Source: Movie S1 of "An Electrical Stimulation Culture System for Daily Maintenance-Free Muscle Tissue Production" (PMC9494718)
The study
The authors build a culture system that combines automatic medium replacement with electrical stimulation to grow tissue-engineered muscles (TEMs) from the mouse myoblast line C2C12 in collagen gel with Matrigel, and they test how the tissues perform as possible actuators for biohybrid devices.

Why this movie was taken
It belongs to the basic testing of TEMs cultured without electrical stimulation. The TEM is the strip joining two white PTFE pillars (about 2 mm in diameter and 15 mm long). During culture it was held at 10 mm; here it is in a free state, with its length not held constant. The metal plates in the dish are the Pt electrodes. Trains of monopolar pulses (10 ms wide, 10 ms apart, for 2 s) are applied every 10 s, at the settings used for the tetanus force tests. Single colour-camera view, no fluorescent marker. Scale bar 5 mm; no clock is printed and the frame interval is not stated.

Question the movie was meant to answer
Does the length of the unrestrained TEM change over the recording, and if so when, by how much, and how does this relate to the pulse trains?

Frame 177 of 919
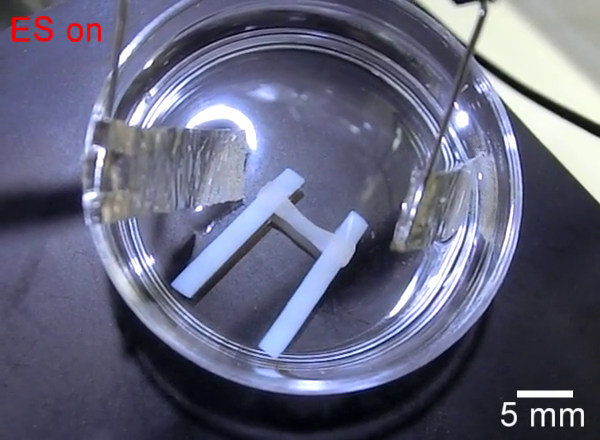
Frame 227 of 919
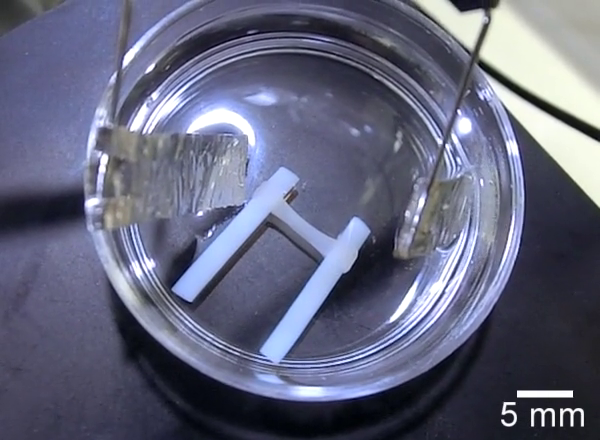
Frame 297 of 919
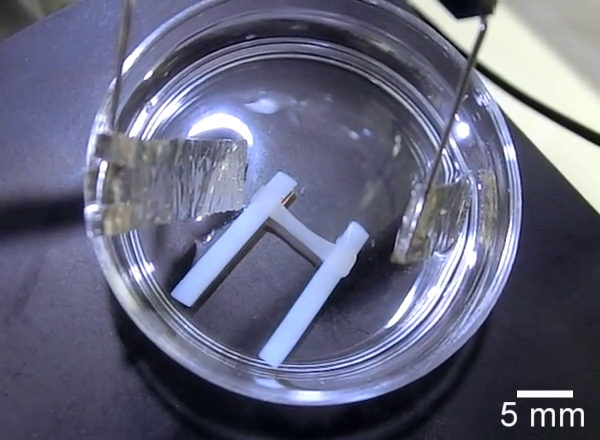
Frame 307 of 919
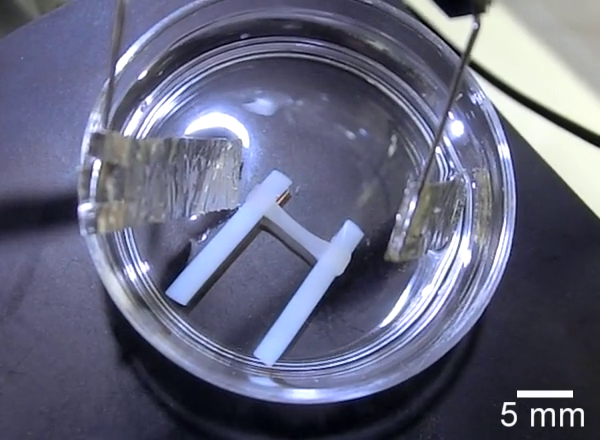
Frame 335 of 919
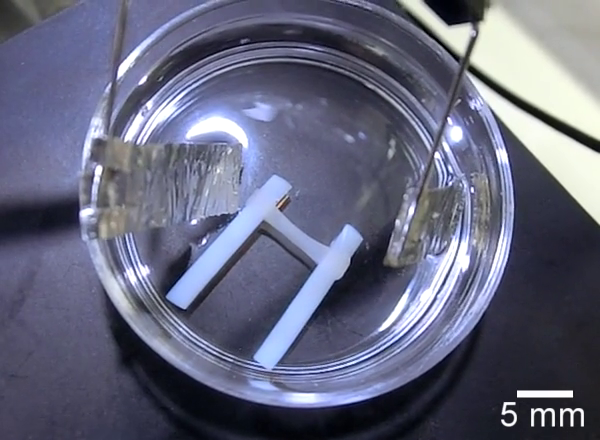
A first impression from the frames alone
The unloaded muscle actively regains its length after tetanus, with no visible antagonist or external spring. Frames: when the stimulation marker goes off, the gap reopens from about 5.9 to 6.6 mm. After the first train one pillar stays where it was dragged while the other swings slightly past its start. Knowledge: cross-bridge detachment can end a pull but cannot push. Inference: something stores energy during shortening. Compressed gel and non-contracting cells are one candidate. Because the pillars pivot while their free ends barely move, the flared cuffs could also be bent and recoil like elastic hinges. A slender soft strip pushing two pillars should tend to bow, yet it looks nearly straight, which would favour the hinges or very low pillar resistance. Contact between one pillar and the flexible Pt foil, or weight and tilt of the pillars, could also supply return force. For an actuator this would mean built-in reset without an opposing muscle.

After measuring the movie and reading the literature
Lab-grown muscle springs back after contracting
When stimulation stops, one lab-grown muscle strip with no opposing muscle regained most of its length in 3 of 3 trials, probably because its own squeezed material acts as a spring, although gravity on the rods it is tied to was not ruled out.

The test that would settle the cause, bare or floating pillars on a level dish, was not done and cannot be run from one movie. What can be settled is the motion. In 3 of 3 pulse trains, in one tissue, the strip shortens by about 0.8-0.9 mm and then re-lengthens: 8.38-7.50-8.29, 8.28-7.47-8.26 and 8.26-7.46-8.25 mm, with noise of 0.01 mm. It regains 89% of the first shortening and 98% of the later two. Most of the return takes about 0.2 s, as fast as the shortening; slow creep follows.

The pillars behave unequally. In train 1 the right pillar is left 0.24 mm inward at the strip attachment and the left one ends 0.15 mm beyond its start. This happened once. In trains 2 and 3 the left pillar simply returns to where it was. So the evidence that the strip's own length, and not a fixed resting place, sets the final gap rests on one train of three.

What drives the return? In all trains the strip thickens as it shortens, near constant volume, and thins again. The tissue itself deforms, which junction bending alone would not give. In train 1 the left junction also passes through its starting angle, unlike a simple hinge. The foil is ruled out as a pushing spring, because contraction carries the pillar away from it and its tip stays still.

The first reader took straightness as a sign of hinges. The strip is in fact most curved when contracted and straightens on return. Compared at equal length, it is slightly more curved on return in train 1, marginally in train 3 and not in train 2, so a small bow is not excluded. A strip only about five times longer than wide need not buckle in any case; that is inference.

Passive recoil of squeezed material is the best explanation. The paper's sections show a cell-poor core inside a muscle rim, a possible spring, but neither force nor stiffness was measured here. 'Actively' is unsupported. Gravity with the strip as a tether remains the main rival.

The paper plots the re-lengthening in Fig. 6b but, in the passages read, discusses only shortening. The nearest opened paper credits the recovery force of a nanotube sheet for relaxation of a C2C12 muscle; another suggests matrix elasticity gives restoring forces. This is a modest new case of a known kind.

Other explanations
1. Gravity on a tilted floor, strip as tether (about 0.18). For: one pillar does most of the returning; a tether set to strip length also explains the 1-of-3 overshoot. Against: needs steady tension in the strip before each train, yet length was flat then; no tilt is visible. Not excluded: level was not recorded.
2. Flared cuffs as main elastic hinges (about 0.10 as sole cause; a minor share is likely). For: pillars pivot, 4.6-4.8 degree relative turn. Against, train 1: right junction turned 2.7 degrees and stayed; left junction swung from +1.9 to -1.7 degrees, through its starting angle, which a hinge resting at zero would not do alone. In trains 2-3 the right junction hardly changes and the left swings back to near its pre-train angle, so they do not exclude a hinge with a reset rest angle.
3. Platinum foil as spring (about 0.02). Contraction moves the left pillar away from the foil, so foil pushing would oppose the return; foil tip shifts <=0.05 mm at on and off. Sticking would be needed.
4. Tissue collars sheared against the floor (about 0.05). Not testable in this view; train 1 overshoot argues against, trains 2-3 do not.
5. Camera or tracking artefact: excluded; per-frame scale, two bodies, and the published trace agrees.

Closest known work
Nearest: PMC4879622 (opened). C2C12 hybrid muscle on a free PEDOT/nanotube sheet; contraction and relaxation are symmetric and the authors credit the sheet's 'recovery force'. Same: C2C12 with passive material that resets length without an antagonist. Differs: synthetic sheet, single twitches, no pillars. Left as new: only the same behaviour in a collagen-Matrigel strip in tetanus, with the thickening and the train 1 overshoot.
PMC13138982 (opened): 3D cultured muscle in different matrices; suggests stronger elastic elements give larger restoring forces. Same idea; recoil of a free strip was not found in the passages read.
PMC8433352 (opened): fibre-scaffold muscle contracted and was 'reversely released'; no cause in the passages read.
PMC3279349 (opened): sarcomere shortening is thought to coil titin and develop a restoring force; native muscle.
PMC8553709 (opened): no matching passage.

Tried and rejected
My first draft used the 0.35 mm tissue-tip shift and treated the overshoot as general; measured at the strip attachment the shift is 0.24 mm and the overshoot occurs in 1 of 3 trains. Bow at matched length: small excess in train 1, marginal in train 3, none in train 2, so 'no bow' was narrowed to 'no large bow'. Foil frame is noisier and shows little right-pillar movement in trains 2-3. The right electrode was too poorly tracked to use. Slow time constants differ between trains and carry no weight. Searches 11-13, 16-18 and 20-23 did not show a paper on recoil of an unloaded collagen-C2C12 strip; absence from ten searches is weak evidence.

